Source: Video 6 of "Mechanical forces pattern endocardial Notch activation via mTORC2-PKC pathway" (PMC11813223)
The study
The authors ask what sets the pattern of Notch activation in the inner lining of the E9.5 mouse heart. They use dofetilide, an antiarrhythmic drug that blocks the potassium current IKr in heart muscle cells, and follow embryos by ultrasound, staining and later heart morphology.

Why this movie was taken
It is the treated counterpart of Video 5 (normal E9.5 embryo). The pregnant mouse was gavaged once with dofetilide (paper: 2 mg/kg) and scanned under isoflurane 1 h later (label "dof 1h"). Greyscale is the ultrasound echo; inside the yellow box, colour Doppler shows motion such as blood flow, red-yellow for one direction and blue for the other (scale ±36.1 mm/s). Right-hand ruler: depth in mm. The bottom trace, 423 BPM, is probably the mother's monitoring: the methods keep her at 400-500 bpm. Printed: 32 MHz, 1/8X playback, frame counter, no elapsed-time clock. No label marks the embryo or its heart; maternal flow may also appear.

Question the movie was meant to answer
What do heartbeat and blood flow look like in an E9.5 embryo 1 h after maternal dofetilide?

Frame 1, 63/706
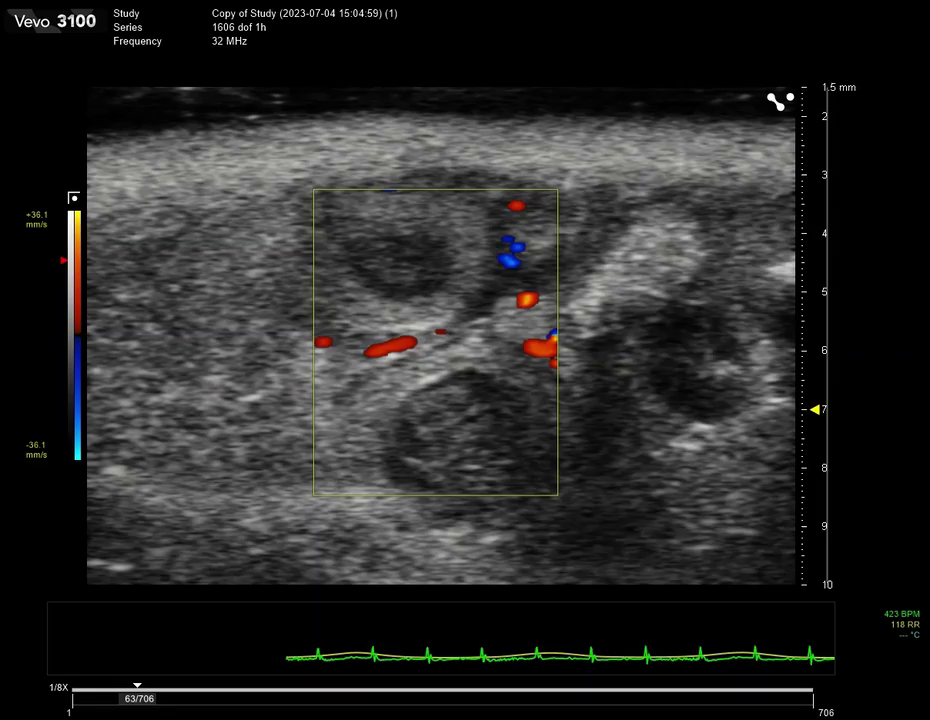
An E9.5 mouse heart is a looped tube that already drives the embryo's circulation: blood passes from common atrium through the atrioventricular canal and ventricle to the outflow tract. Contracting myocardium surrounds cardiac jelly and the endocardial lining, which bears the flow. In other work, embryonic rodent cardiomyocytes rely heavily on IKr to repolarise, so blocking it can slow, disorder or stop their beating, whereas the adult mouse heart depends on it little. Maternal dofetilide therefore tests the embryo's pump, and with it the mechanical input to endocardial Notch, while largely sparing the mother's.

The mother's heart is beating regularly: the evenly spaced spikes read 423 BPM, and a slower wave, about one per 3.5 beats, fits her breathing at 118 per minute. This says nothing about embryonic rate.

Rounded, echo-poor profiles within brighter tissue are probably conceptuses in uterus and decidua. Blood is moving now in small patches, with flow in opposite directions stacked beside the upper profile, possibly embryonic heart or vessels. The elongated patch in the bright tissue between two profiles is more likely a maternal vessel. Which signals belong to the embryo, and whether its heart is slowed, must come from their rhythm over later frames.

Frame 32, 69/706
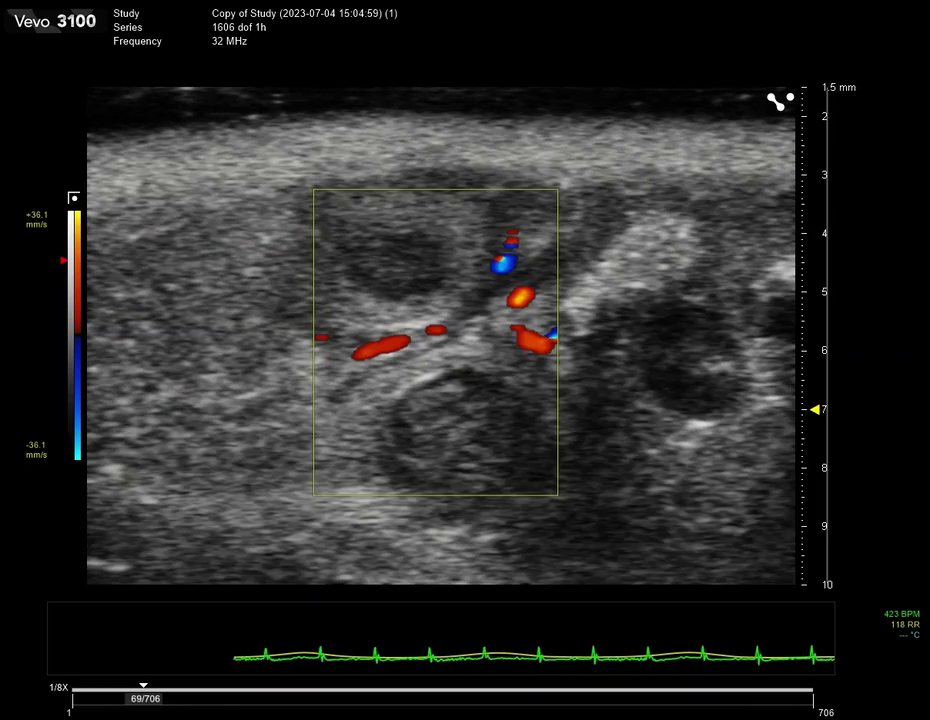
Blood in the vessel beside the upper conceptus passes through what looks like a single pulse. The interval spans almost one maternal beat, about 140 ms by the ECG. Its largest Doppler signal starts as flow away from the probe, switches to the opposite direction midway, then returns. The two extremes of the velocity scale touch during the switches, so flow may simply have exceeded 36 mm/s and wrapped rather than reversed.

This timing weakens my earlier suggestion of an embryonic source. E9.5 mouse hearts in culture beat about 109-127 times a minute, some 470-550 ms per beat [PMC3229565], and dofetilide would lengthen that, so a maternal uterine or decidual artery is more likely, though one cycle cannot settle it. The elongated vessel between the conceptuses keeps one direction, its signal shrinking and recovering, as a maternal vessel might.

No conceptus shows visible wall contraction, but the interval is too short to mean that an embryonic heart has slowed or stopped.

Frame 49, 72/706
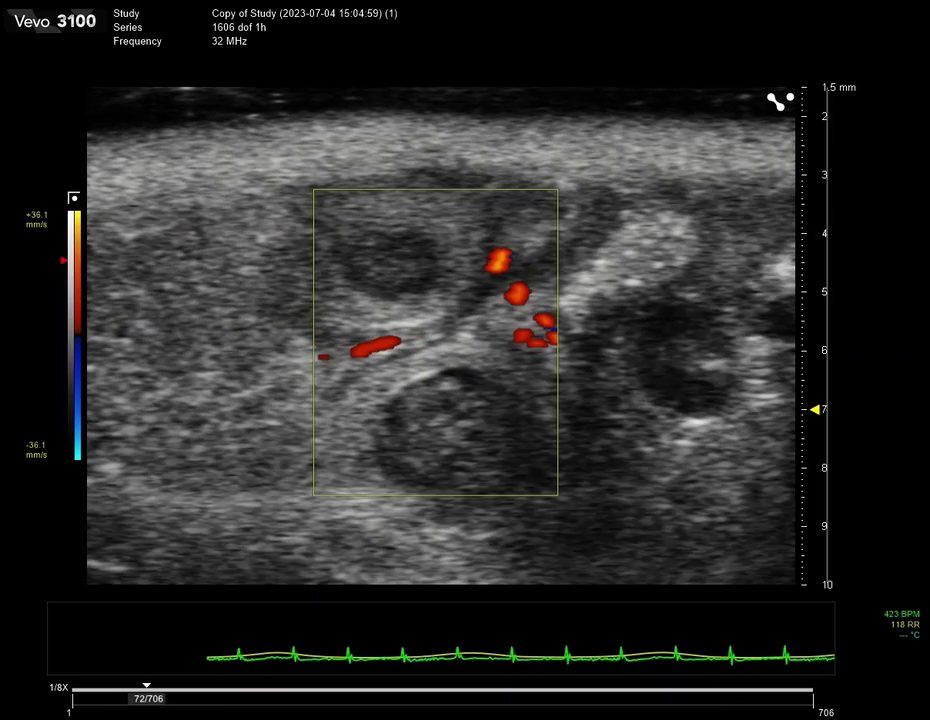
The vessel beside the upper conceptus is slowing, probably between maternal pulses. Its largest Doppler signal passes from the away direction, through a mixed stage where the scale's extremes touch, to moderate flow toward the probe. That fits a fast arterial jet dropping back within the scale better than blood reversing.

The ECG supports a maternal source. The interval lasts about 70 ms, half a maternal beat. If the trace's leading edge marks the present, it began about 60 ms after a maternal R spike and ends just before the next. The same switch also fell late in the previous maternal beat, about 110-130 ms after its R spike, so the rhythm now tracks the mother over about one and a half beats.

Neighbouring vessels weaken together: the next patch slows, small superficial signals vanish, the deeper cluster breaks up, and the elongated vessel loses its side segment. This suggests a shared diastolic fall.

No flow or wall beat appears within a conceptus, but about 210 ms is less than one normal embryonic cycle, so arrest cannot be inferred.

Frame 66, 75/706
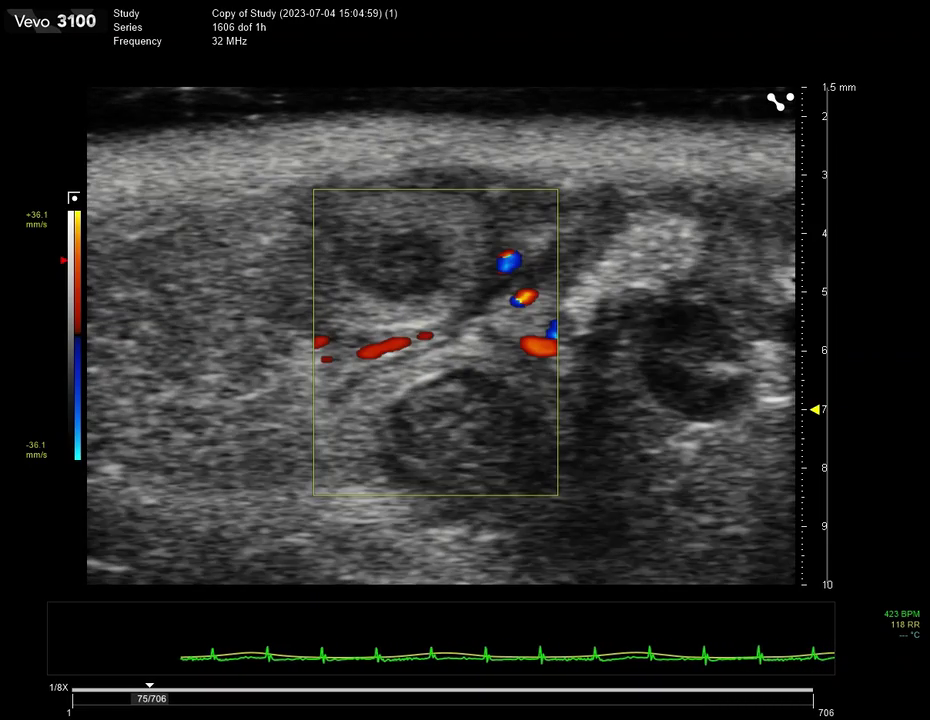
The mother's next heartbeat drives a new pulse through the vessels beside the upper conceptus. Her R spike falls early in this 70 ms interval. Flow in the uppermost vessel then speeds up: its signal crosses from moderate flow toward the probe to the away direction, with the scale's extremes touching at the crossing. The next vessel and the deeper cluster brighten and develop the same touching extremes, which fits fast systolic blood wrapping past the scale rather than reversing. The phase now repeats that of one beat earlier, so about two beats follow the maternal rhythm, making uterine or decidual arteries the stronger reading.

The elongated vessel almost disappears as the others accelerate, then refills. My shared diastolic fall was too simple: this may be a vein or a later-filling artery, or breathing, which is near its peak as the tissue shifts, may be moving it through the scan plane.

No conceptus shows its own flow or wall beat, but about 280 ms is still too short to diagnose embryonic arrest.

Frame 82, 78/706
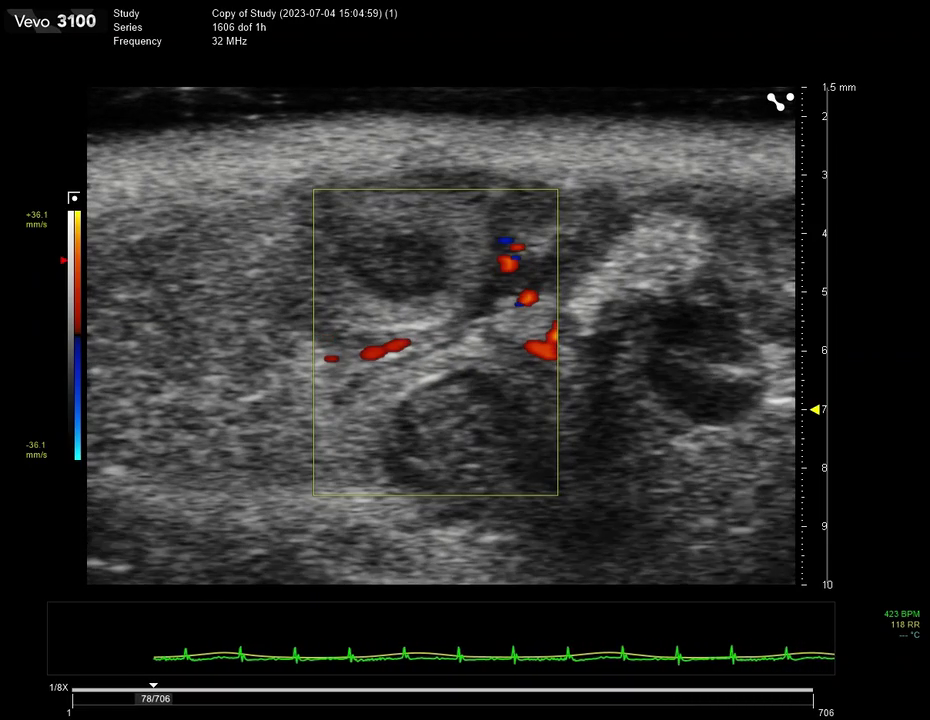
Blood in the vessels beside the upper conceptus is slowing again toward the end of a maternal beat. By the ECG, this 70 ms starts about 57 ms after her R spike and ends just before the next is due. The uppermost large signal passes from the away direction through a mixed stage to moderate flow toward the probe, while the next vessel loses its fastest core. The deeper cluster's opposite-direction part also becomes flow toward the probe, as expected if wrapped systolic velocities fall back within scale.

This repeats the phase seen one beat earlier, so about two and a half beats now favour maternal arteries. Smaller superficial signals do not follow: they appear and peak during the slowing, whereas last time they vanished. They may be a delayed branch, a vein or vessels moved into the plane by breathing.

No conceptus shows internal flow or wall beat over about 350 ms. That is still shorter than one E9.5 cycle, some 470-550 ms in culture [PMC3229565], and the plane may miss the heart, so arrest remains unproven.

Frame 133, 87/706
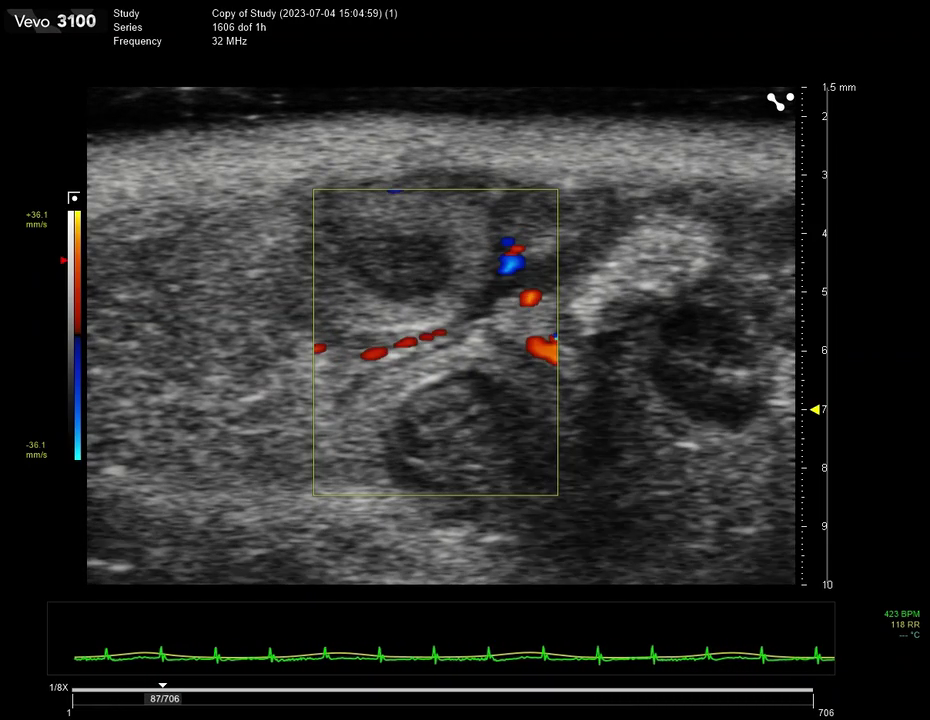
The mother's pulse again drives the vessels beside the upper conceptus, now through about one and a half of her beats (about 210 ms). In the uppermost vessel, blood accelerates after her R spike until its signal wraps to the away direction about 50 ms later, slows to moderate flow toward the probe, then peaks again about 140 ms after the first peak. The next vessel and deeper cluster strengthen near both peaks. With roughly four beats in step, a maternal arterial source is well supported.

The elongated vessel shrinks around the R spike and lengthens in or just after systole. Because this persists as her breath falls from peak to trough, a slightly delayed artery now seems likelier than the breathing or vein I proposed, though breathing may modulate it.

Neither conceptus in the Doppler box shows convincing internal flow or rhythmic wall beat over about 550 ms. That is roughly one cycle of a cultured E9.5 heart [PMC3229565], but less than the roughly 770 ms cycle of the untreated Video 5 embryo, so it cannot yet show slowing or stopping; a plane missing the heart or flow too slow to detect would look the same. The third conceptus is not Doppler-sampled.

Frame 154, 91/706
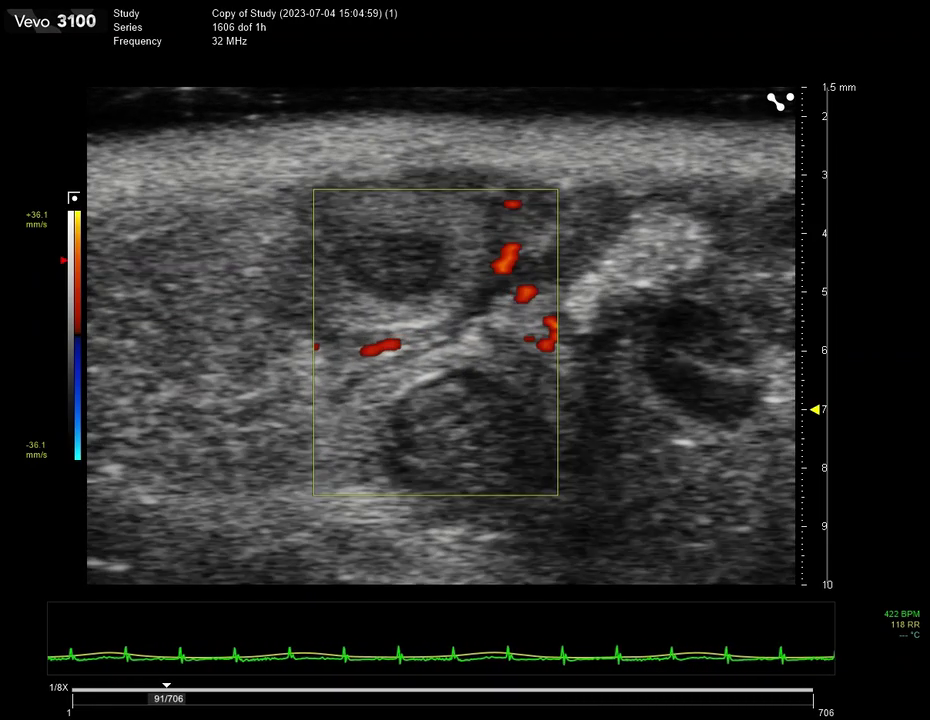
Blood in the maternal vessels beside the upper conceptus is slowing as the mother's heart relaxes and fills. By the ECG, these roughly 90 ms run from about 50 ms after her R spike to just before the next is due. In the uppermost vessel, flow passes from its wrapped systolic peak back to moderate flow toward the probe; a wrapped fleck reappears briefly near the end, so the fall is not smooth. The next vessel wraps just after that peak and then fades, and the deeper cluster shrinks last.

The elongated vessel fills to its longest about 25 ms after the uppermost vessel's peak, then shortens, supporting a slightly delayed artery. Small superficial signals again appear late in the beat, now near the trough of her breath rather than its peak. A delayed branch or vein therefore seems likelier than breathing alone.

Neither Doppler-sampled conceptus shows its own flow or rhythmic wall beat over about 650 ms. An embryonic pause remains possible, but without an identified heart, it is unproven.

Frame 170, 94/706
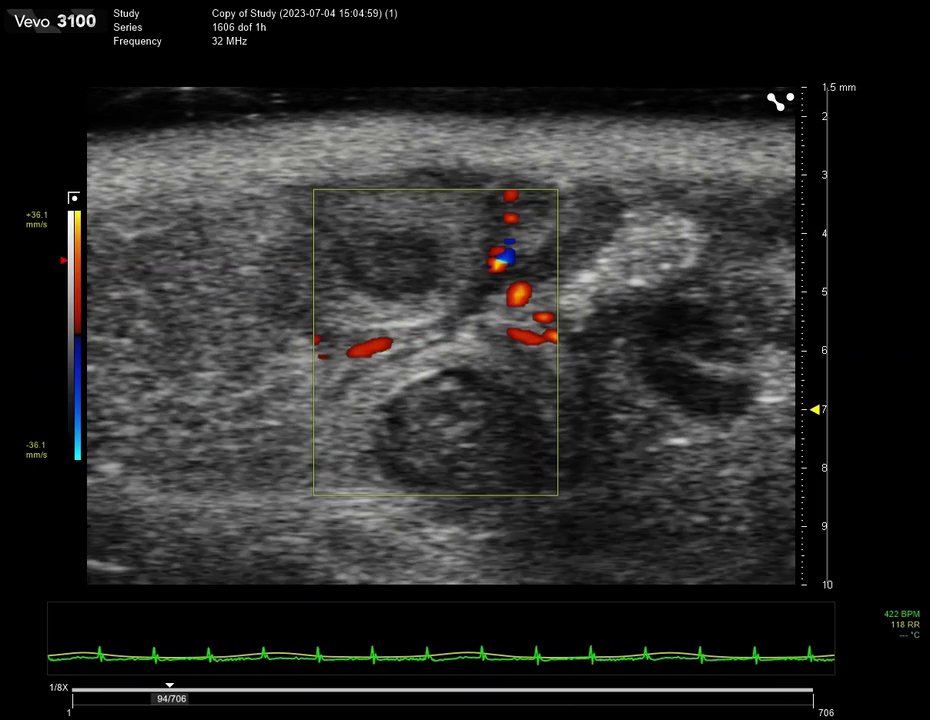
The mother's next heartbeat sends another pressure pulse through the vessels beside the upper conceptus. Her R spike falls early in these 70 ms. In the uppermost vessel, blood is already faster about 20 ms later and wraps the velocity scale by about 40 ms. By 60 ms it is partly back within scale. The next vessel brightens steadily and the deeper cluster broadens, so about five beats now fit maternal arterial flow.

The elongated vessel shortens as the uppermost one accelerates, then refills to its longest at the same time as that vessel's peak. Its filling still seems to begin late, but the 25 ms peak delay I described does not repeat here. Small superficial signals also multiply during systole, so I was wrong to tie them to late in the beat; they are probably small vessels near the detection threshold.

Neither Doppler-sampled conceptus shows internal flow or rhythmic wall beat over about 720 ms, but without an identified heart this cannot separate a dofetilide-induced pause from a missed plane.

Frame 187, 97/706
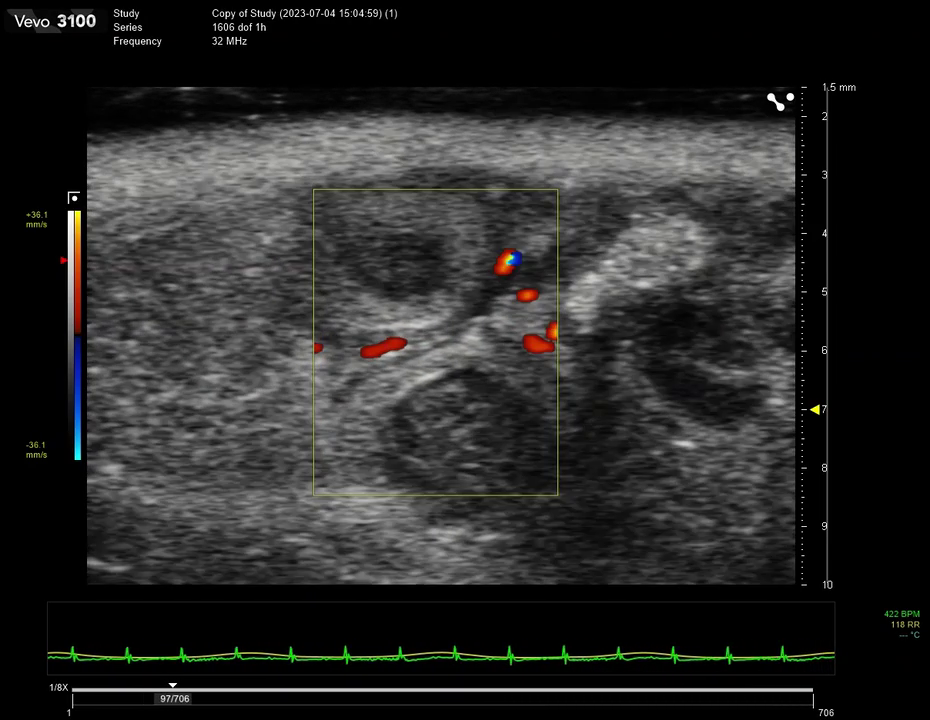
Blood in the maternal vessels slows less evenly than before as her heart relaxes and fills. By the ECG, these 70 ms run from about 65 ms after her R spike to just before the next. The vessel nearest the upper conceptus gains a larger away-direction area about 20-25 ms in, then contracts to one patch still mixing directions, with the scale's extremes touching. It never returns to moderate flow toward the probe, so I read its partial recovery last time too simply as systole ending.

The next vessel fades from the start, while the deeper cluster wraps partway through, then shrinks. The elongated vessel stays filled. The vessels and lower conceptus shift together as her breath nears its peak, so a changed slice or beam angle probably blurs the pulse. The maternal reading survives, but this beat adds little to it.

Neither sampled conceptus shows its own flow or wall beat over about 790 ms, still inconclusive without an identified heart.

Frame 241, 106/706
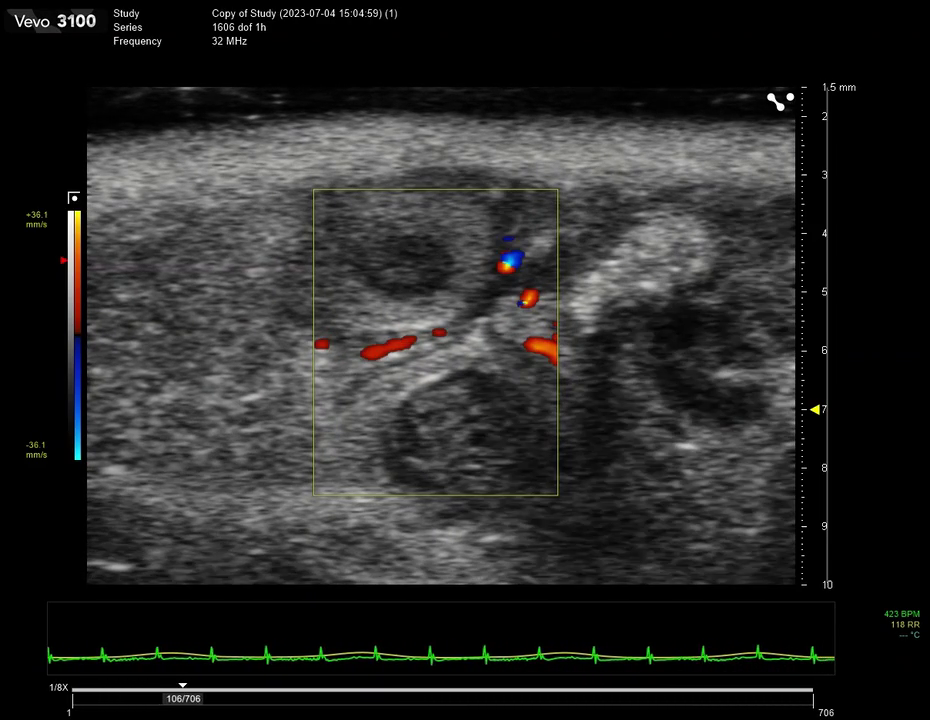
The mother's heart drives another one and a half pulses through the vessels beside the upper conceptus. By the ECG, these roughly 210 ms contain two R spikes. Blood in the uppermost vessel is still wrapping the velocity scale about 60 ms after the first spike, slows to moderate flow toward the probe just before the second, then wraps again about 25 ms after it and more fully by 60 ms. The next vessel and deeper cluster brighten after the second spike too.

This clear fall and rise returns as her breath drops from peak toward trough, supporting breathing as what blurred the previous beat. The elongated vessel shortens around each R spike and is fuller about 60 ms after both, as expected of a maternal artery filling slightly late.

Neither Doppler-sampled conceptus shows its own flow or rhythmic wall beat over about 1 s. That is about two cycles of a cultured E9.5 heart [PMC3229565], but little more than one of the untreated Video 5 embryo's. A pause is increasingly compatible, but no embryonic heart has been identified, so a missed plane or undetectably slow flow remains possible.

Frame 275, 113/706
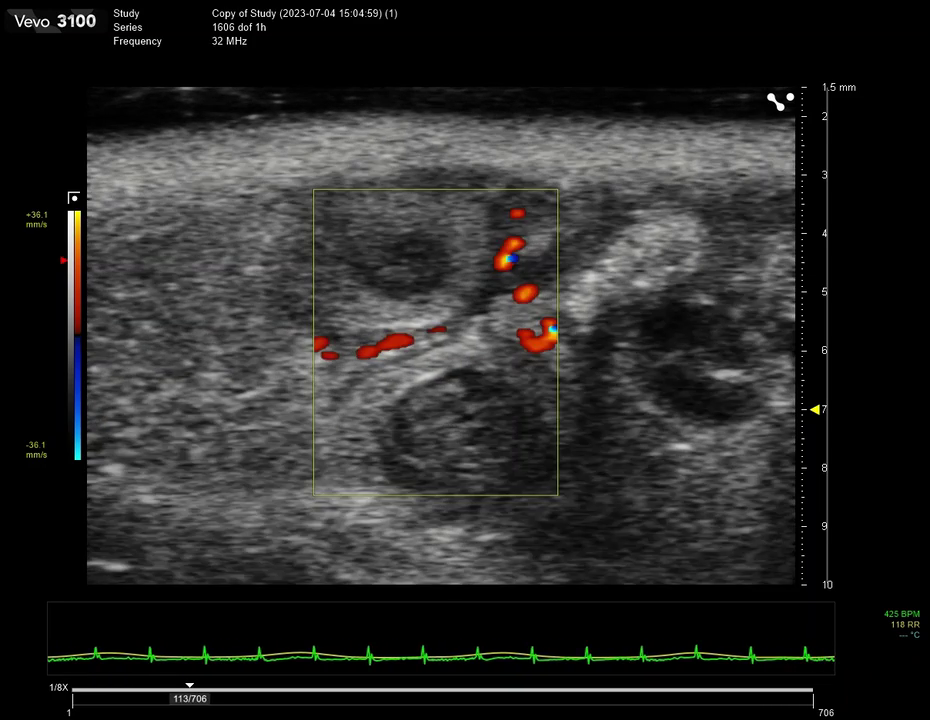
The maternal uterine or decidual vessels pass through a little more than one further cardiac cycle, about 160 ms, from 57 ms after one R spike to 75 ms after the next. Blood in the uppermost vessel loses most of its wrapped signal within about 25 ms. It starts to build again around the second spike, wraps strongly 25-50 ms later, and is mostly back within scale by the end.

The elongated vessel is short from about 40 ms before the R spike until just after it, with a brief partial recovery between. It is longest at the end, as the uppermost one slows, which again fits an artery filling late. The deeper cluster also still wraps at the end.

The third conceptus's two echo-poor spaces become more clearly separated as her breath leaves its trough. This gradual, one-way change suggests a shifted slice rather than a heartbeat.

Neither Doppler-sampled conceptus shows its own flow or rhythmic wall beat over about 1.15 s. Without an identified heart, this is still not evidence of dofetilide arrest.

